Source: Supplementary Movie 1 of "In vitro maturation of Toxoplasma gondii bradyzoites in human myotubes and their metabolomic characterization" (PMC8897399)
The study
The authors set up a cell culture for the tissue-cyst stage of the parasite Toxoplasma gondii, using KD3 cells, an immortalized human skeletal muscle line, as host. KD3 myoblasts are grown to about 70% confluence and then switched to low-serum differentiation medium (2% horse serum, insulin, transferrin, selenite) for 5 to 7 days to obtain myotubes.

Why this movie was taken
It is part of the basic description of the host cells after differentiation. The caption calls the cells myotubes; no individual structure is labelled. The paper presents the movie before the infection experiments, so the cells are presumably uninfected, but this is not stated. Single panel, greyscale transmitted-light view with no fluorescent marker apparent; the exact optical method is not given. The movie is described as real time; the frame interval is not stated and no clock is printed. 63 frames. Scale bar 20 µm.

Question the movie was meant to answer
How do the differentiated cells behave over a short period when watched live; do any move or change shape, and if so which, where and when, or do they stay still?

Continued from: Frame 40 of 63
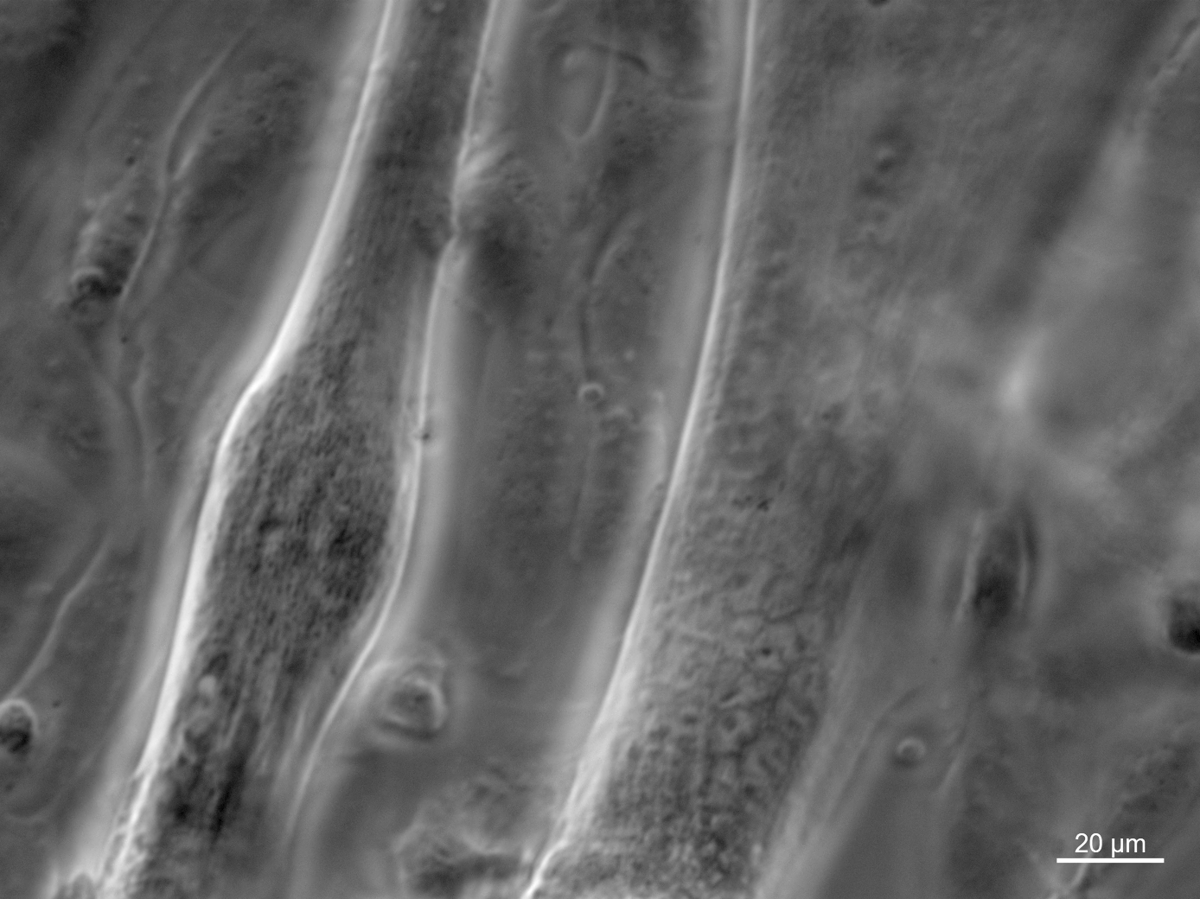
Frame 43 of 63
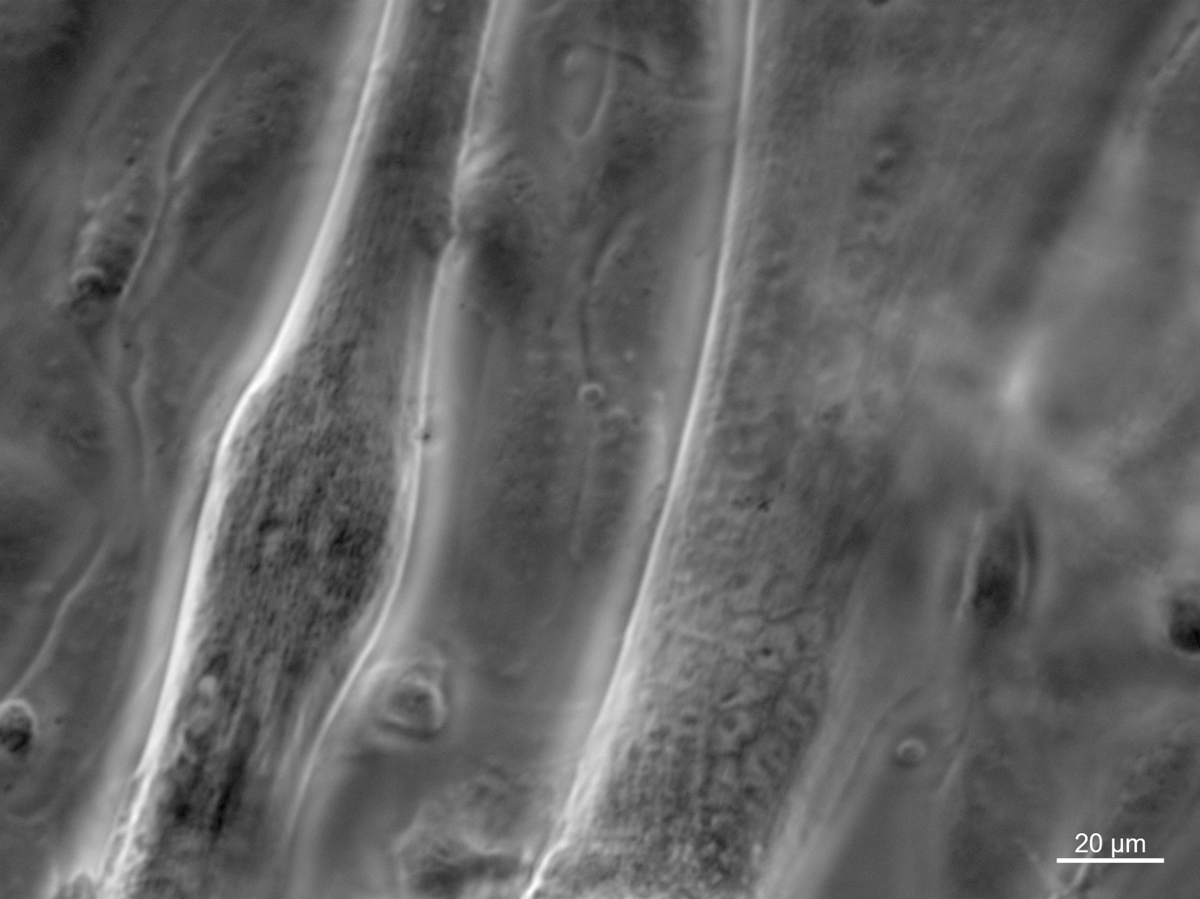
The right myotube rests through these three frames. Its paired dark specks, the dark point in its lower mesh and its long edge hold position to within about 0.1 µm, well below even the small twitch at frame 39. The mesh shows no lasting change either, so the repeated contractions have not remodelled the cell. The left myotube, its notch and the flatter cells are equally still.

Membrane potential and sarcoplasmic reticulum calcium have probably settled back to resting levels, leaving myosin disengaged, though neither is measured. The pause is about as long as the gaps between recent twitches, so it does not show that the activity has ended.

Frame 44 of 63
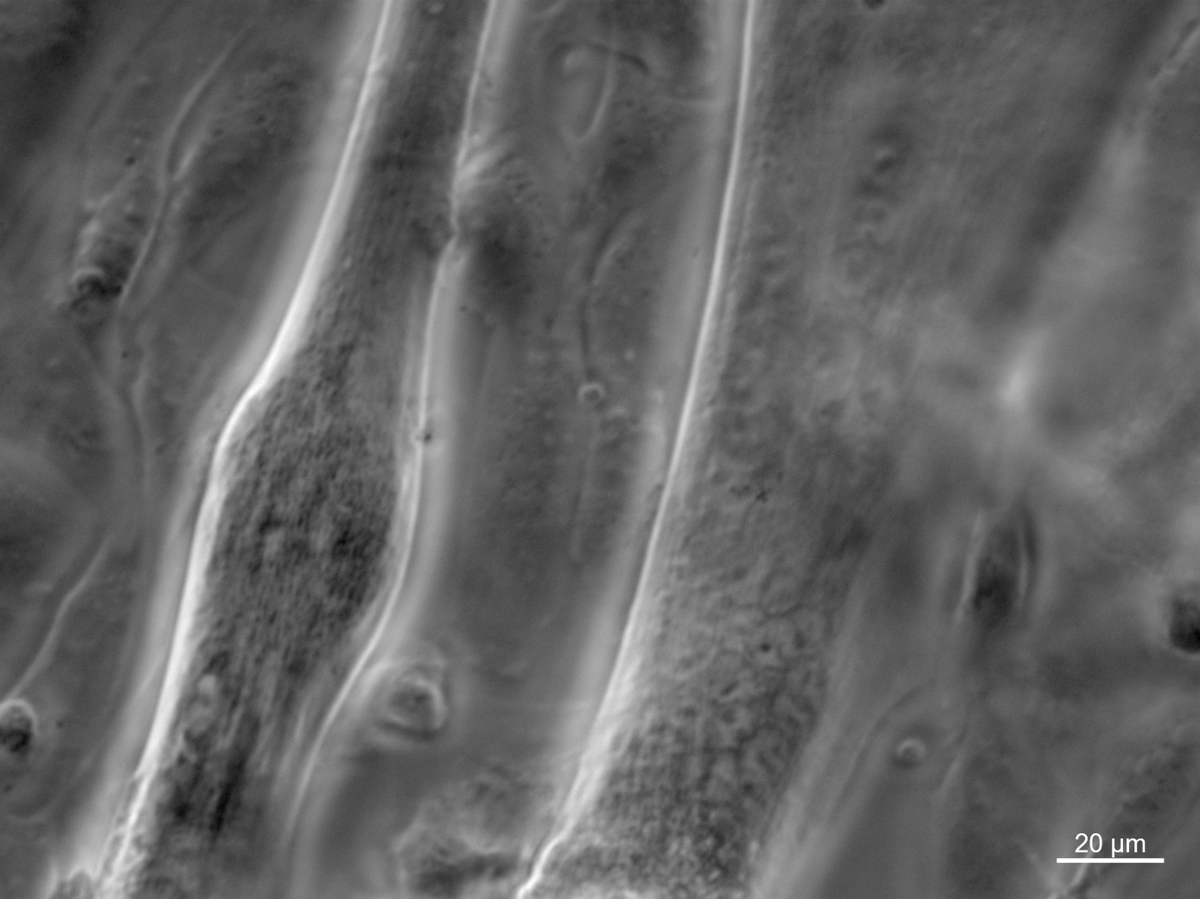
Both myotubes now contract together, in the strongest event so far. Between frames 43 and 44 the right myotube's paired dark specks move about 1.8 µm toward the upper end of the cell, the mesh in its lower part follows by about 1 µm, and the long edge bows outward by about 1 µm. Movement again shrinks toward the upper end, so the segment between shortens and thickens.

The left myotube moves in the same frame. The outer shoulder of its swelling slides about 0.9 µm, its neck is drawn about half a micrometre toward the swelling, and the swelling widens by about half a micrometre as its two edges move apart. Local shortening with thickening is what contraction of this cell would produce, and a passive drag by its neighbour would not easily do so. The ring-shaped body on the thin cells between stays put, so a stage shift or refocusing does not explain either movement.

The two cells are probably driven by a shared trigger, through electrical coupling or a join outside the field; neither is visible. A fuller calcium store after the short rest could explain the large size, but that is a guess.

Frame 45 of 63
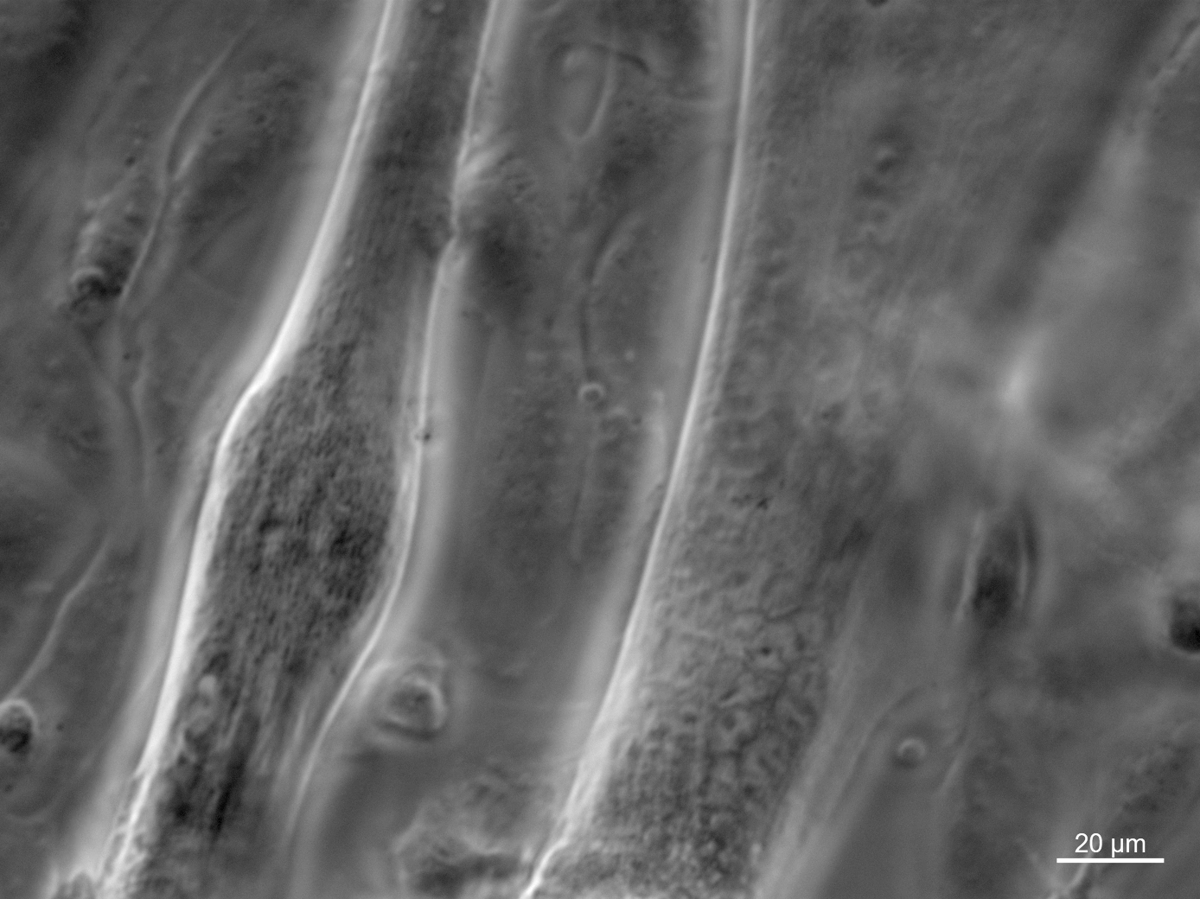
Both myotubes relax from the large contraction. The right myotube's paired dark specks slide back about 1.4 µm, leaving about 0.4 µm still to recover, the rounded outlines in its lower mesh return the same way, and its long edge eases inward by about 0.7 µm. The left myotube's shoulder slides back about 0.6 µm and its swelling narrows again. Most of the return takes one frame in both cells, as it did after most of the smaller twitches, so a larger contraction is not noticeably slower to release at this sampling.

Calcium is presumably being pumped back into the sarcoplasmic reticulum, letting myosin detach and elastic elements restore each cell's length, though none of this is labelled.

The ring-shaped body between the myotubes stays put, so the return, like the contraction, belongs to the two thick cells.

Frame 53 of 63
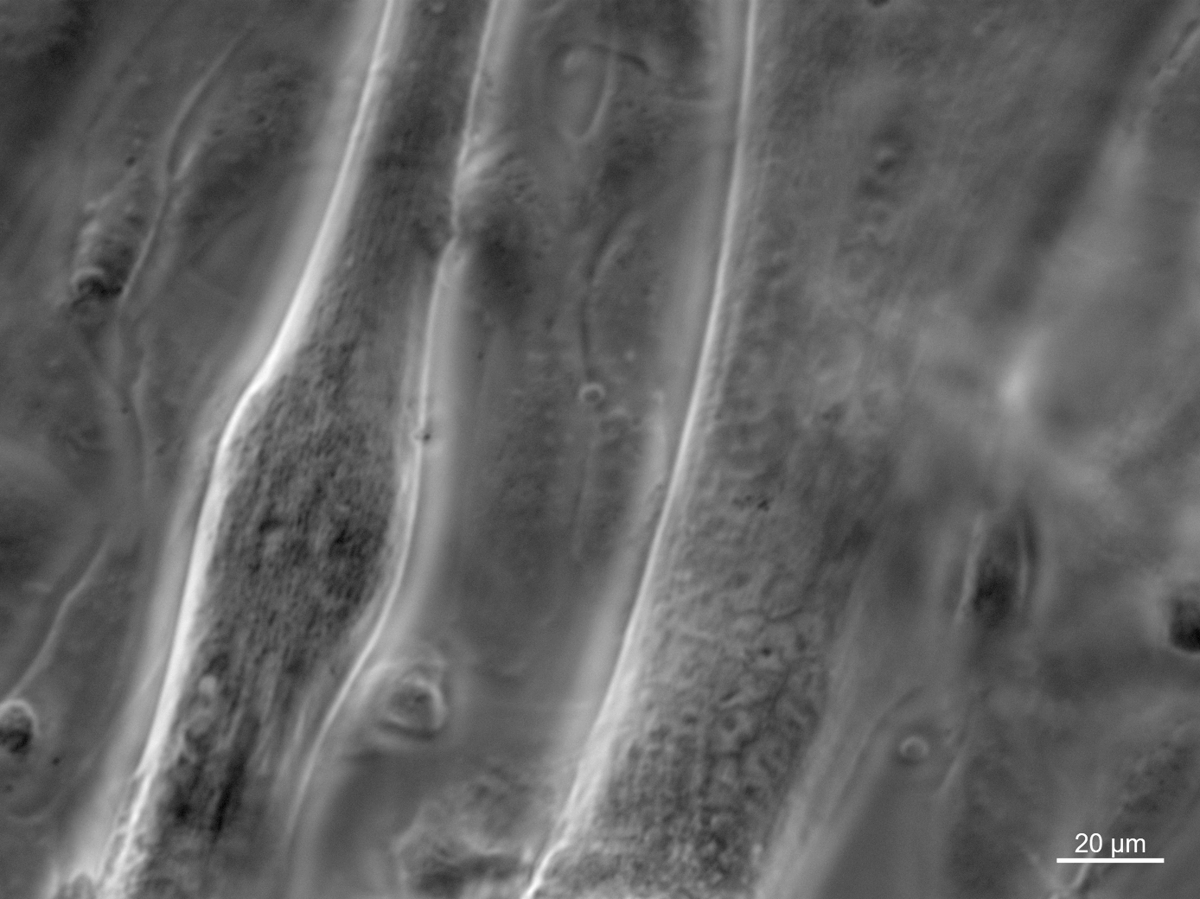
Both myotubes twitch again while the right one is still settling. At frame 47 the right myotube's paired dark specks jump about 0.6 µm toward the upper end of the cell and largely return by frame 48; the left myotube's shoulder moves about 0.3 µm and its swelling about 0.2 µm in the same frame. A weaker event builds over frames 51 and 52, to about 0.4 µm in the right cell and 0.15 µm in the left, and most of it has reversed by frame 53. Between these, both cells sit close to their earlier arrangement, so recoil is nearly complete each time.

The frame 47 twitch follows the large one by three frames, as the second of the earlier strong pair followed the first. A second, smaller release from incompletely refilled calcium stores would fit, but two examples do not establish it.

A small speck beside the left myotube's inner edge drifts about 6 µm from frame 47 to 53 while the cells beneath stay fixed, so it is probably loose material in the medium.

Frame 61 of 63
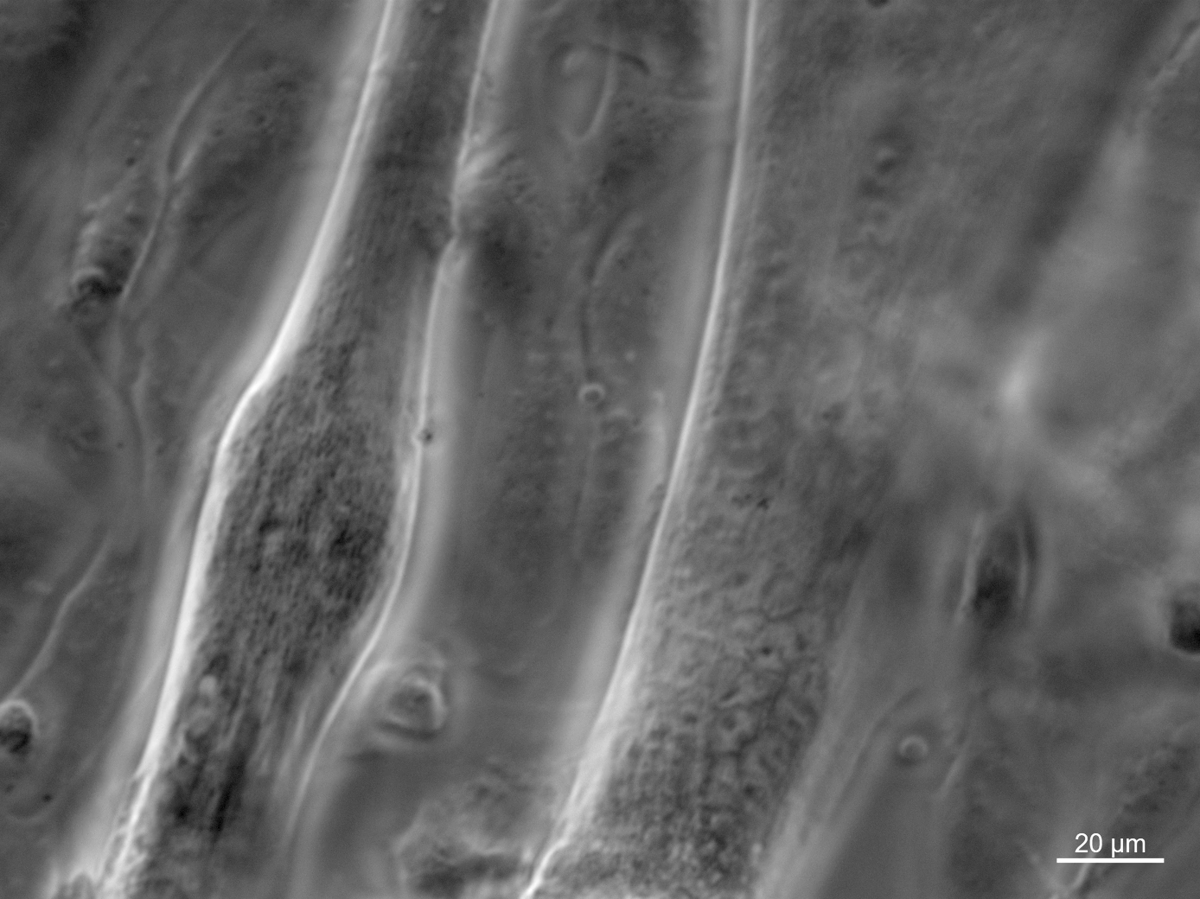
The right myotube stays near rest except for two events. At frame 57 its paired dark specks move only about 0.15 µm, in the usual direction, with the left myotube shifting by less than 0.1 µm; this may be a very weak twitch. At frame 61 a clearer one begins: the specks move about 0.45 µm toward the upper end of the cell, the lower mesh shifts with them and the long edge bows outward by about 0.4 µm. The left myotube's shoulder moves by about 0.2 µm in the same frame, while the ring-shaped body between stays in place.

Twitches therefore continue every few frames at very different strengths. Variable membrane depolarisation or calcium release would explain this, though neither is recorded.

The speck beside the left myotube drifts about 7 µm over these eight frames, and another at the far left moves similarly. Both drift gradually, so motion in the medium does not explain the sudden shifts of the myotubes.

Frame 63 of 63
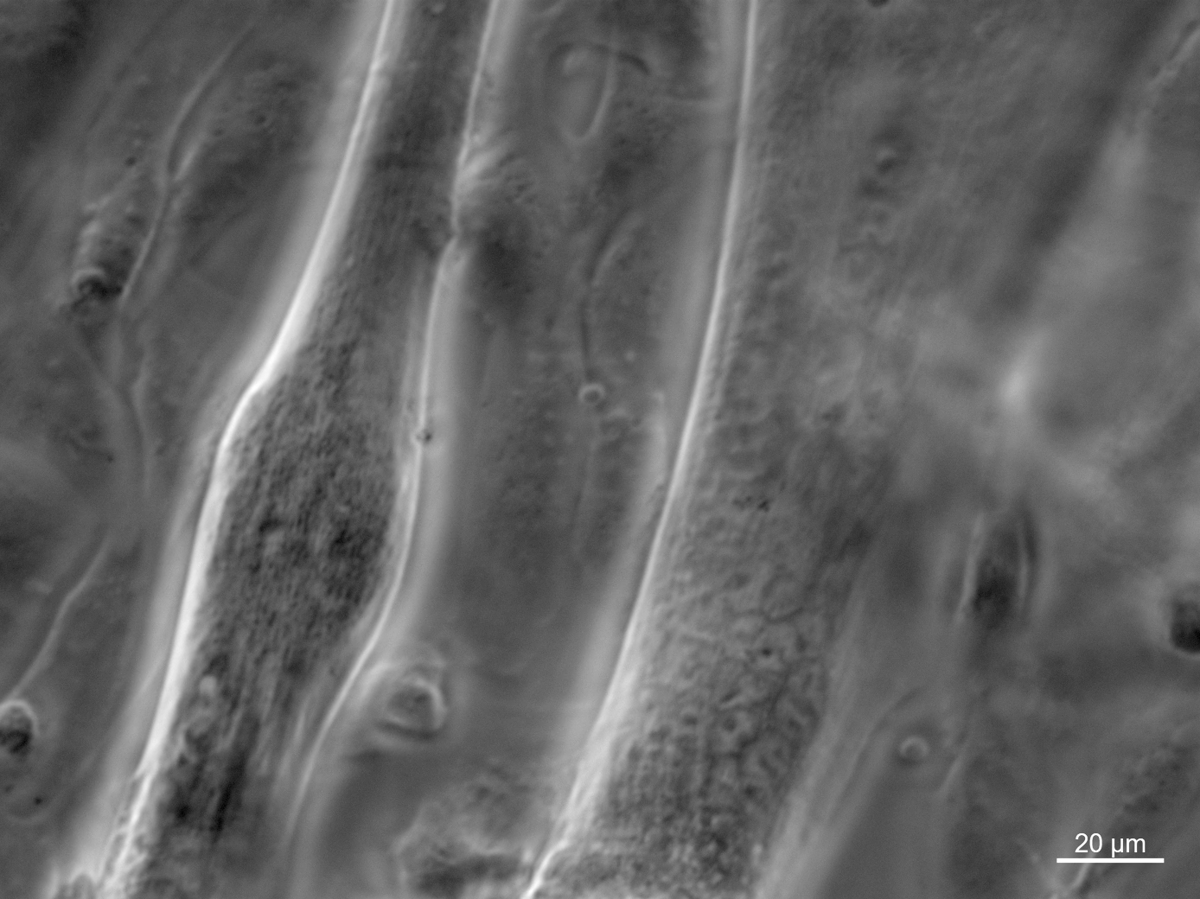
The right myotube holds its contraction through frame 62 and relaxes almost completely by frame 63. Its paired dark specks stay about 0.5 µm from rest at frame 62, then return to within 0.1 µm, and the long edge loses its outward bow. The left myotube's small shift follows the same course. Calcium reuptake and myosin detachment are probably behind this, though neither is measured. Loose material at the far left keeps drifting, by about 2 µm.

Over the whole movie, the right myotube twitches repeatedly: it is relaxing at the start, then contracts at frames 13, 21, 27, 30, 34, 39, 44, 47, 51 and 61, with a doubtful event at 57. The left myotube moves in the same frames at roughly a quarter to a half of the size, clearly in the stronger events and near the detection limit in the weakest. Repeated return to the same position, with shortening and thickening inside the field, favours spontaneous twitching by working contractile machinery in both cells. What links them, and whether membrane firing drives them, cannot be told without calcium or voltage signals or a view of their ends.

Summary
KD3 myoblasts fuse into myotubes. In a mature myotube, calcium released from the sarcoplasmic reticulum lets myosin pull on actin, and calcium reuptake lets elastic elements restore the resting shape. Times are given as frames, because the interval is unknown. The right myotube was relaxing when the movie began, settled by about frame 4, then twitched with onsets at frames 13, 21, 27, 30, 34, 39, 44, 47, 51 and 61, with a doubtful event at 57. Each time its contents moved along the axis toward the upper end and its long edge bowed outward, then both returned, usually within one to three frames of onset. The movement of its dark specks ranged from about 0.3 to 1.8 µm, largest at frame 44. The left myotube moved in the same frames but less: its neck drew toward its swelling, which widened by about half a micrometre at frame 44. The flatter cells between and beyond showed no detectable contraction. Repeated, reversible shortening fits spontaneous twitching, although calcium and voltage were not recorded. Loose particles drifted steadily over still cells, probably in the medium.

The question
Largely answered: the two thick myotubes twitch and the flatter cells stay still within detection. The right myotube moves most, along its axis and with outward bowing of its long edge; the left contracts weakly in step with it, best seen around the outer shoulder and inner edge of its swelling. Frames 43, 44 and 45 show the clearest cycle of rest, contraction and relaxation; frames 26, 28 and 29 show another. From frame 27 to 61 onsets come every three to six frames at very uneven strength, with longer gaps before that. No cell changes shape lastingly. In the right cell the upper part of the visible segment shortens, which argues against a mere tug from beyond that end. The twitch rate in seconds and the trigger are not established, because there is no clock and no calcium or voltage signal. The left cell's weakest movements are close to the detection limit.

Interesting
1. The two myotubes move in the same frames, although the ring-shaped body on the thin cells between them does not move. They may be electrically coupled, be branches of one cell joined outside the field, or share a trigger; in rat cultures nearly synchronous firing was attributed to coupling or branching (PMC5095645). I am confident of the synchrony at this sampling, but not of its cause. Faster calcium imaging of both cells, with and without a gap-junction blocker, and a wider field would separate these.

2. Strong contractions at frames 27 and 44 were each followed three frames later by another, and twitch size varied several-fold. Partial refilling of calcium stores, or changing recruitment of myofibrils, might explain this. Confidence is low with about ten events. Longer, timed recordings with a calcium indicator, with and without tetrodotoxin or ryanodine receptor block, would separate membrane firing from store release.

3. The right myotube's lower part is packed with pale rounded bodies about 8 µm wide, several with a dark centre. They resemble the clearer rounded bodies, probably nuclei with nucleoli, in the second movie of these cultures, so they are probably clustered nuclei, although vacuoles remain possible. They are carried along with each twitch. A DNA stain with a membrane dye would identify them.

